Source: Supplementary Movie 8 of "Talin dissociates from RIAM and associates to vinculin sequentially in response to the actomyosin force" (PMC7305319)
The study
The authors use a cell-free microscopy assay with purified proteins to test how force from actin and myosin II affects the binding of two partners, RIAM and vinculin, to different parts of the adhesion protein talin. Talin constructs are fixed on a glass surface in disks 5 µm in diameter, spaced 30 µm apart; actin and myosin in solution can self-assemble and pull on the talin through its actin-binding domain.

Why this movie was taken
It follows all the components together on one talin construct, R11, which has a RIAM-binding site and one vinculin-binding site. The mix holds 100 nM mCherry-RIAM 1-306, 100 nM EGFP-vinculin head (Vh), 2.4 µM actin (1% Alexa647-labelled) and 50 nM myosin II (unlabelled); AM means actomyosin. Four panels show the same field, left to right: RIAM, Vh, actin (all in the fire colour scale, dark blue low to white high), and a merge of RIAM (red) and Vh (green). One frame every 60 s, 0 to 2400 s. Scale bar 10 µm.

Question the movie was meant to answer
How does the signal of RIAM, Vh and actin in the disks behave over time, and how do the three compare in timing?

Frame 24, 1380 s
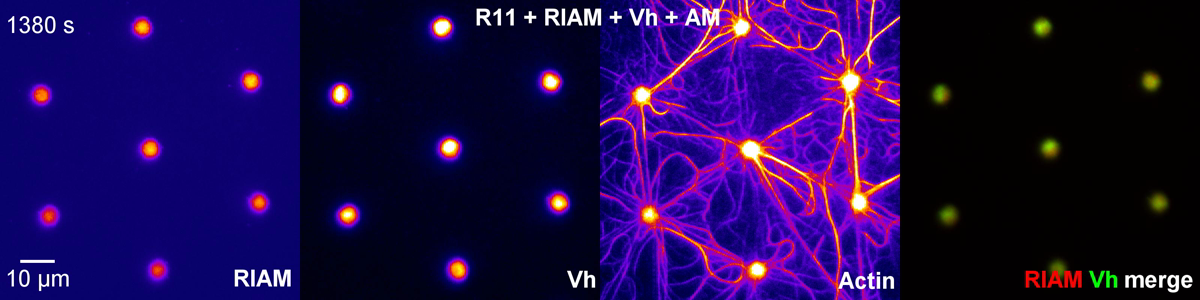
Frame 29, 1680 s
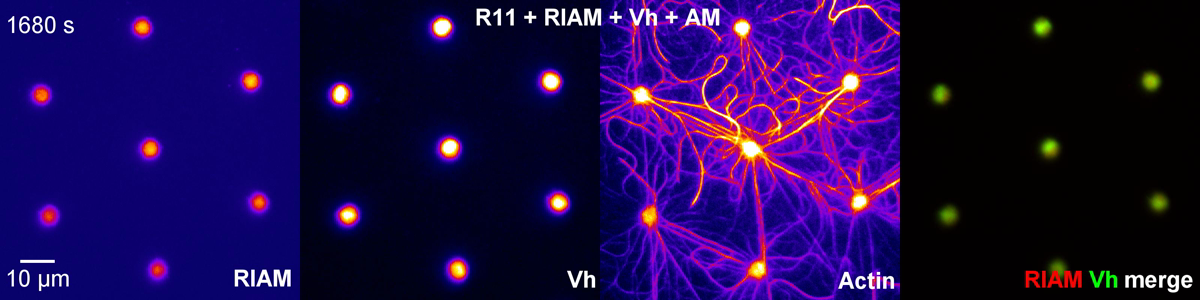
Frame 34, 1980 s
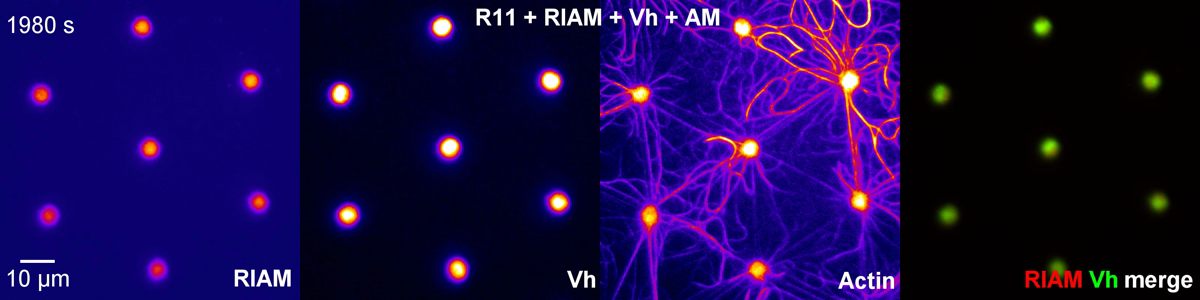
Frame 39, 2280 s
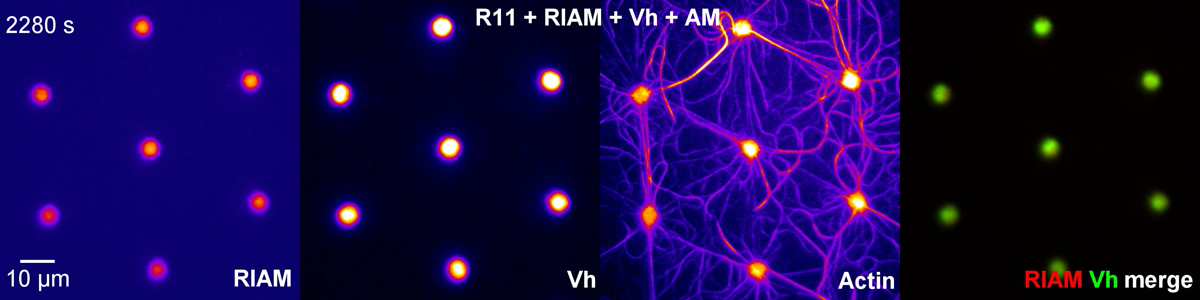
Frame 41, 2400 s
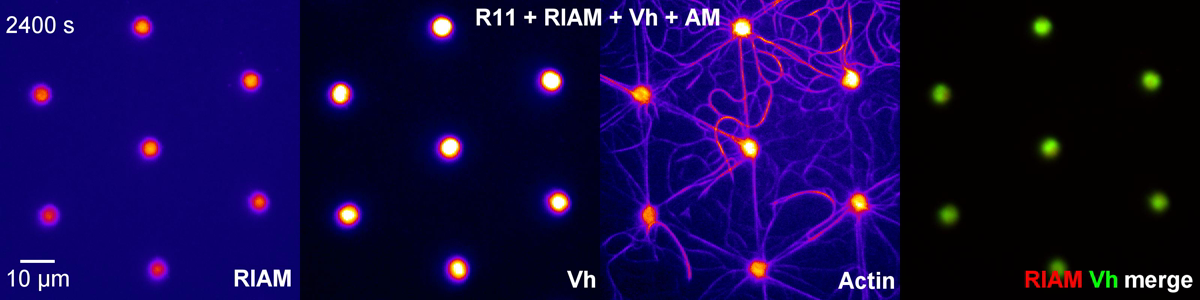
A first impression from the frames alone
Vh binding outlasts the actin that opened R11: talin keeps a memory of past pulling. The lower left actin core dims from about 1380 s and the bottom core later. The network between disks is sparse by 2400 s, and whole cables vanish within a minute. Vh does not fall on any disk, and it keeps rising at unsaturated rims until about 2280 s. If Vh simply reported current force, some disk should dip after losing its cables. From other work, bound vinculin head can stop stretched talin refolding. Which cause applies here is a guess: locked-open talin, slow Vh release, or weak pulling inside the core. A hysteretic switch would make adhesions remember force after it ends.

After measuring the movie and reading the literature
Vinculin stays on talin as actin thins
In this purified-protein assay the vinculin head keeps building up on all seven talin R11 disks while actin there thins by about 15-40%, but no force was measured or removed, and slow vinculin-head release after force was already known.

No movie here measures force, removes it, or washes out free Vh, so the proposed memory cannot be tested. What can be tested is whether vinculin head (Vh) stays on talin R11 as actin thins, and it does.

On 7 of 7 disks actin declines, ending at 0.61-0.85 of its peak, and the network between disks falls from 52.9 to 27.7. On the same 7 disks rim Vh gains 32-54% between frames 24 and 41. After the ten largest one-minute cable losses, drawn from five disks, Vh was higher five minutes later in 10 of 10. The pattern repeats on 5 of 5 R11 disks in Movie 2, and on R1-R2-R3 in Movies 1 and 7, though that construct takes up some Vh without actomyosin. In Movie 10, which has no actin panel, 6 of 12 disks slip by 1-4 units, so Vh is not strictly unable to fall.

The cause is open. R11 cores are dimmer, not empty: the lower left ends at 146 against 11 at the start. Long cables are a poor proxy for traction, since short capped filaments with myosin load Vh onto R1-R2-R3. Vh is still rising, which simple retention does not explain. I therefore favour residual pulling with slow filling and slow release, at about 50%. Several results do not help it. Late Vh gain is unrelated to actin across disks (n=7). Detrended ring actin and Vh correlate negatively on 3 of 7 disks. In Movie 7 some R1-R2-R3 cores fall close to background while Vh still rises. RIAM is lower on 7 of 7 disks but flattens at the end, and its bleaching was not measured. Locking after force loss therefore remains at about 30%. Actin bleaching or focus, about 15%, has no control, although a different dye also fades in Movie 1.

Either way, little is new. Fig. 4f plots R11 actin falling after about 900 s while Vh climbs to 2400 s, with the actin trace stopping at 1500 s; Fig. 4b,c show the divergence as kymographs. The paper says vinculin locks talin stretched, and its Discussion cites slow Vh dissociation after force release in vitro. Its reviewers' file says adding blebbistatin to reverse binding removed the network. A later single-molecule paper says vinculin binding precludes refolding. Two likely precedents, Ciobanasu 2014 and Yao 2014, could not be opened. What remains is one R11-specific experiment: remove force and free Vh, then measure release.

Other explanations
(a) Vh locks R11 open after force has truly fallen (first reader), about 30% as the main cause. For: known for Vh and talin; the source Discussion cites slow Vh dissociation after force release; Movie 7 cores near background keep Vh. Against: no force readout, no wash-out of free Vh (100 nM throughout), R11 cores not empty, Vh still rising. RIAM also fails to return without Vh in Movie 5: 4 of 4 measured disks, of which 3 had clearly falling actin; weak, because actin remains.
(b) Actin dimming is mainly Alexa647 bleaching or network leaving the focal section, about 15%. For: the dark fifth percentile falls too (19 to 11). Against: dimming varies by disk, cables vanish within a minute, and similar dimming occurs with Alexa594 actin in Movie 1. No bleaching control exists, so the share is unknown.
(c) Vh rise is display artefact or constitutive binding, about 5% for R11. Against: seen in two panels with different scaling; R11 without actomyosin rises only about 32-39% from a low level in Movie 2 (raw display values) and stays very dim in Movie 10. For R1-R2-R3 (Movies 1, 7) constitutive binding is a larger concern.

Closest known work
Nearest paper opened: the source, PMC7305319 - same assay and data, with the decline and rise plotted and slow Vh release stated from refs 20, 21. Also opened in passages: PMC10354202: vinculin binding precludes talin refolding, and head dissociates more slowly than full-length; single R3 domain under tweezers, not R11 with actomyosin. PMC4686655: active vinculin stabilises adhesions against Y-27632 and may prevent R3 refolding; cells, not purified R11. Not readable: Ciobanasu et al. 2014 (PMC3916842), ref 21 and probably the direct precedent - from memory, reversible binding with refolding limited by vinculin dissociation, a lead only; Yao et al. 2014 (PMC3980218), whose title says vinculin locks talin unfolded. Search result only: PMC7947202 and PMC9716431, MeshCODE, talin switches as mechanical memory. Left as new: at most an R11-specific test of Vh retention after force loss, which this movie does not provide.

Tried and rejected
Vh dips after sudden cable loss: 0 of 10 events are below baseline five minutes on, but only 5 of 7 disks contribute. Detrended ring actin against rim Vh: negative at p<0.05 in 3 of 7 disks; ring actin against next Vh step: positive at p<0.05 in 1 of 7 (its printed label says rim, the values used were merge green). No consistent dependence. Late actin loss or mean actin against late Vh gain: not significant, n=7. Vh panel alone rejected as too saturated (up to 99% of core pixels on the top disk); merge green also clips at the brightest top and centre pixels. RIAM recovery as a Vh-independent sign of refolding: none with Vh (7 of 7) or without (4 of 4), not decisive because actin persists and mCherry bleaching was not measured. Text-label and scale-bar objects in Movies 7 and 10 were ignored.

